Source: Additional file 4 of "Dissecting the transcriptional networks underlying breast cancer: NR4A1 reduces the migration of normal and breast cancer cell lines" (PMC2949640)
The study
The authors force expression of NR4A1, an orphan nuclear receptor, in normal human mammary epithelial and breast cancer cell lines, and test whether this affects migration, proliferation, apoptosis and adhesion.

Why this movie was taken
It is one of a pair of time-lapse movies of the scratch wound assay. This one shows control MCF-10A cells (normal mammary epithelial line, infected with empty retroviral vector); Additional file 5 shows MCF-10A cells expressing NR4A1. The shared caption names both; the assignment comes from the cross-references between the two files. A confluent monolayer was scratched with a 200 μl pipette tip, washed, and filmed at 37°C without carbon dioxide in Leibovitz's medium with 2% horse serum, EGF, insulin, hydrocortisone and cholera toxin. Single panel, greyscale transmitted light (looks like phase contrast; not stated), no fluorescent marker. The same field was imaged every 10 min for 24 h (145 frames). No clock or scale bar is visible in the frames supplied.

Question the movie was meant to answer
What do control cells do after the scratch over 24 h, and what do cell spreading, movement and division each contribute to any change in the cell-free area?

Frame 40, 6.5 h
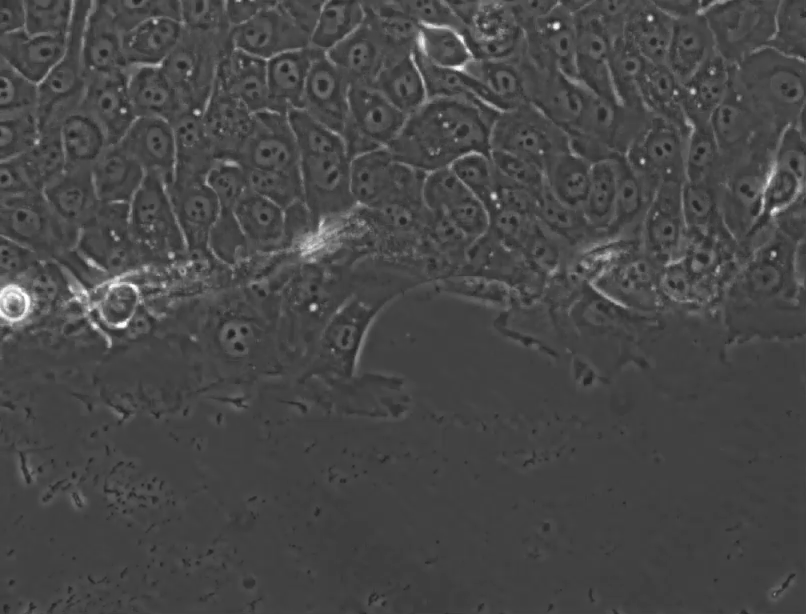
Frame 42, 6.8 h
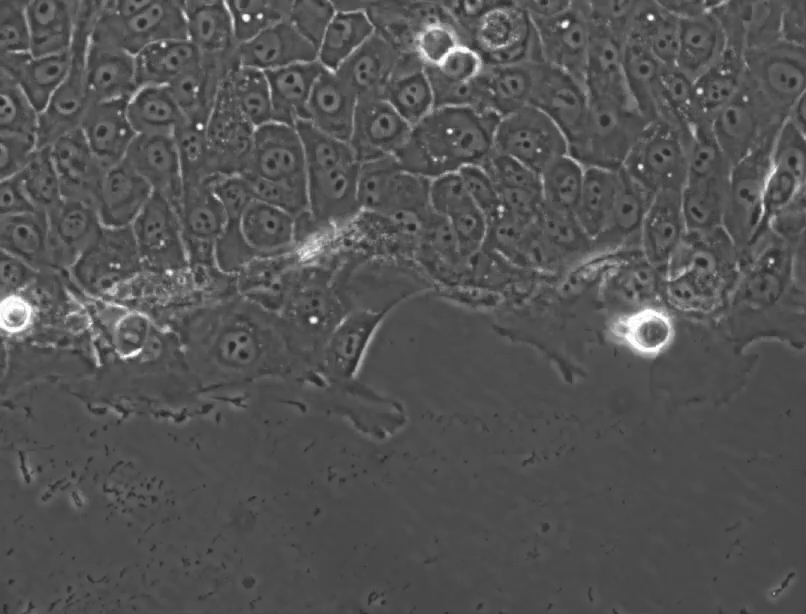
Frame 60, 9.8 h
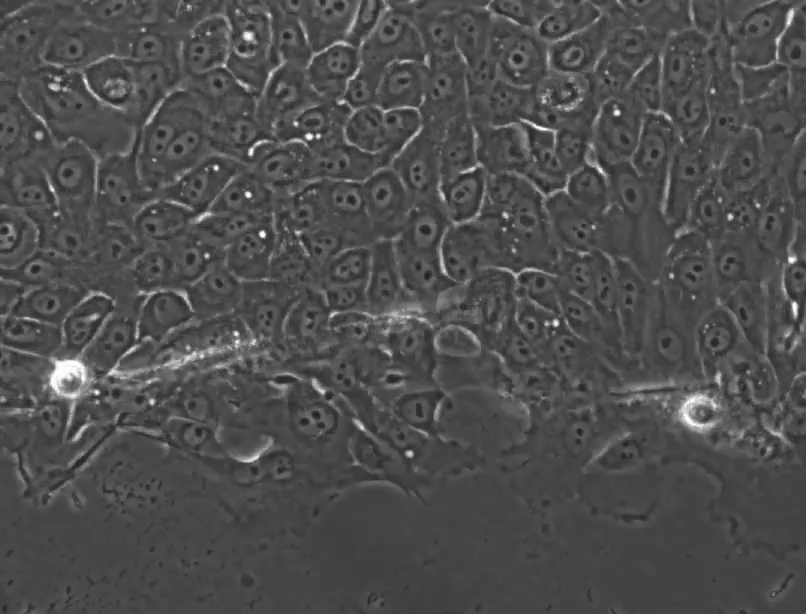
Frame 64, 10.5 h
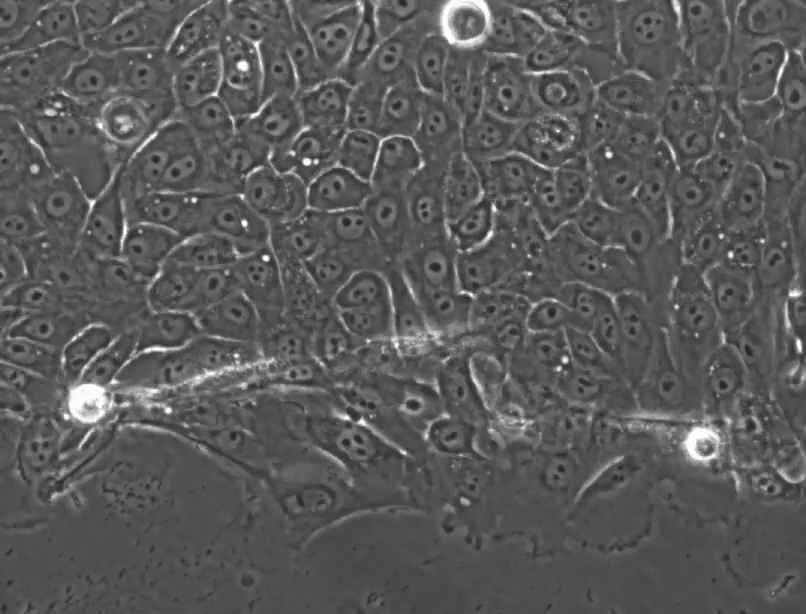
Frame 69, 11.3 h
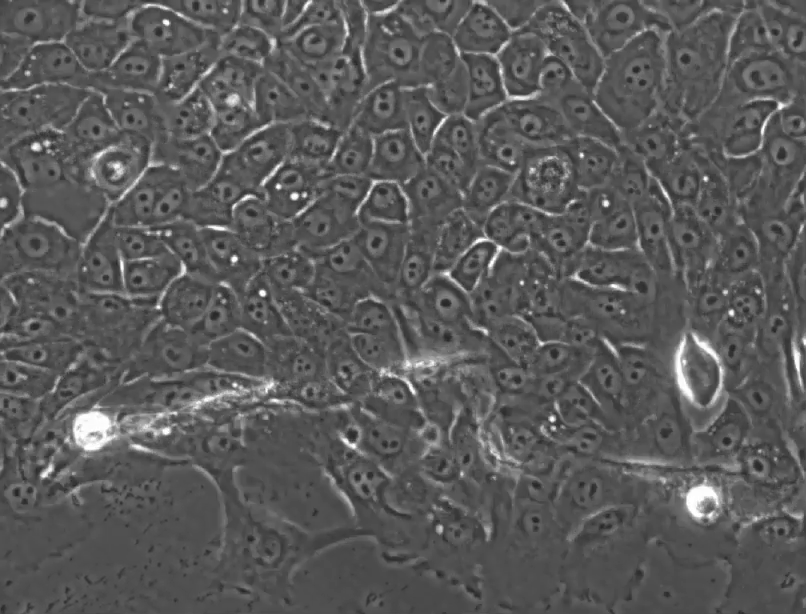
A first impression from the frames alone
The sheet's sideways flow reverses at about 10-12 h, around the time the leader loses its attachment. Seen: the fold-end sphere shifts inward along the margin as it advances from 5.3 to about 10.8 h, then drifts back outward and leaves the field after 17.8 h. Two ringed cells many rows behind also drift one way until about 10 h and then back; the front sphere turns back between 11.5 and 12.3 h. The gap debris stays nearly still through these turns, so stage drift is unlikely. The notes describe only woundward speed and shear. Inference: the margin may carry lateral tension that is released when the leader's arms thin and break (10.8-11.5 h), or the sheet may have a slow sideways mode of its own. Deep cells seem to turn before the arm gives way, which argues against simple recoil. Positions were judged by eye from contact sheets.

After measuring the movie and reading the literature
Advancing cell sheet swings sideways, rear mostly first
In one film of a healing scratch, a sheet of breast epithelial cells drifted to one side for hours and then swung to the other, and most rows far from the wound turned about an hour before rows near the front and before the leader cell at the edge came loose.

No cause could be tested here: there is one turn, one leader release and one companion movie. What can be shown is the turn and its timing.

A scratched sheet of control MCF-10A cells does not simply march into the gap. For about nine hours it also slides to the image right, and then it swings left. Velocimetry gives +15 to +26 px/h in most deep rows at 4-9 h and -12 to -19 px/h at 11-13 h. Of 98 image patches that could be followed through the turn, 82 changed from right to left. Scratch debris is nearly still until about 12 h, so the stage did not cause it. The sheet never goes backward; its woundward speed rises as it turns, although only 3 of 6 column blocks place that rise at 9.3-9.7 h.

The leader's arm gives way at 11.3-11.5 h. By then 62 of 82 turning patches have already turned, including 26 of 27 deep ones, and deep speed shows no kink at the break. Leader release is therefore not the trigger. A local contribution in the middle of the front, which turns at about 11.2-11.7 h, stays open.

Deep rows turned before near-front rows in 7 of 8 column blocks, pooled 9.85 against 11.26 h. I do not claim a forward wave. The left-most block has the opposite order, the front-most band turns slightly before the band behind it, the front-right corner is early, and depth correlates only weakly with time (rho 0.38).

The companion movie adds a caution. Its brightness flickers in step with this one, which suggests one filming run, though stage jitter does not match. In the NR4A1 sheet, 4 of 8 column blocks turn the same way at 9.7-9.9 h and 4 do not. Over the whole run the lateral traces are uncorrelated, and the woundward match is borderline (p 0.053). A shared disturbance is possible and not proved, and this movie is not an independent repeat.

The paper reports closure distance only; Figures 2 to 6 show no lateral motion. The nearest paper opened, on waves in wound assays, averages parallel motion out, and another sets it aside. Slow collective reversals are known, so this is a new case of a known kind, in one field. Several fields on separate days, with temperature logged, would show whether followers regularly turn before the edge.

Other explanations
1. Recoil on leader release (0.05 as trigger). Against: 62 of 82 patches, and 26 of 27 deep ones, turn before 11.3 h; deep lateral speed is steady across the break, -9 to -14 px/h in pairs 67-71. For: the middle of the front turns at about 11.2-11.7 h, so a local contribution there is open, as is slow thinning of the arm before the break. A laser cut would be the test and cannot be run here.
2. Shared change in the run, such as temperature or medium (0.4). For: brightness traces of the two files match (level r 0.90, difference r 0.68-0.70 at zero lag); 4 of 8 S5 blocks turn at 9.7-9.9 h. Against: 4 of 8 blocks do not; whole-course lateral r 0.00 (p 0.49), right third 0.27 (p 0.30), left third -0.31; woundward r 0.74 only borderline (p 0.053) and best at a lag of about 0.5 h rather than zero; S5's strongest speed step is at 18.0 h with 9.8 h second; debris shows no jump in position or sharpness at 9.5-10 h.
3. Pull from unseen neighbouring or opposite cells (0.2, overlaps the internal mode). Not testable in this field.
4. Stage or sample drift (<0.03). Debris is still and rows differ in timing.
5. Velocimetry error or new cells entering (<0.03). The same turn is seen in tracked patches.

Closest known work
PMC4109844 (opened, passages read; Zaritsky 2014) is nearest: wound assays in normal and tumour cells with backward waves of acceleration and directionality, and coordinated clusters formed away from the wound. It uses absolute parallel speed and states that mean parallel velocity is about zero. New here: a signed, field-wide mean parallel velocity that changes sign, in one field.
PMC5990758 (opened, passages read; Tlili 2018): backward velocity waves with a period near 2 h; the transverse component is set aside. It cites slow modes and random rotation reversals in confined sheets, which are similar in kind.
PMC7075903 (abstract only): swirl-like velocity correlations over ten or more cells, which makes a coherent drift ordinary.
PMC7892579 (abstract only): ERK-wave model; no sideways reversal in the abstract.

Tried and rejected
Leader release as trigger: rejected by timing. A clean rear-to-front wave: not supported, only a trend. A simultaneous woundward step at all columns: not supported, 3 of 6 blocks. Whole-course coupling of lateral motion between wells: not significant. Stage jitter did not match between files at zero lag, so joint filming rests on brightness alone. Focus or stage jump at 9.5-10 h: none in S5 debris. Debris registration after about 12.3 h failed in the main movie. Searches found no paper on a signed lateral reversal at a wound.

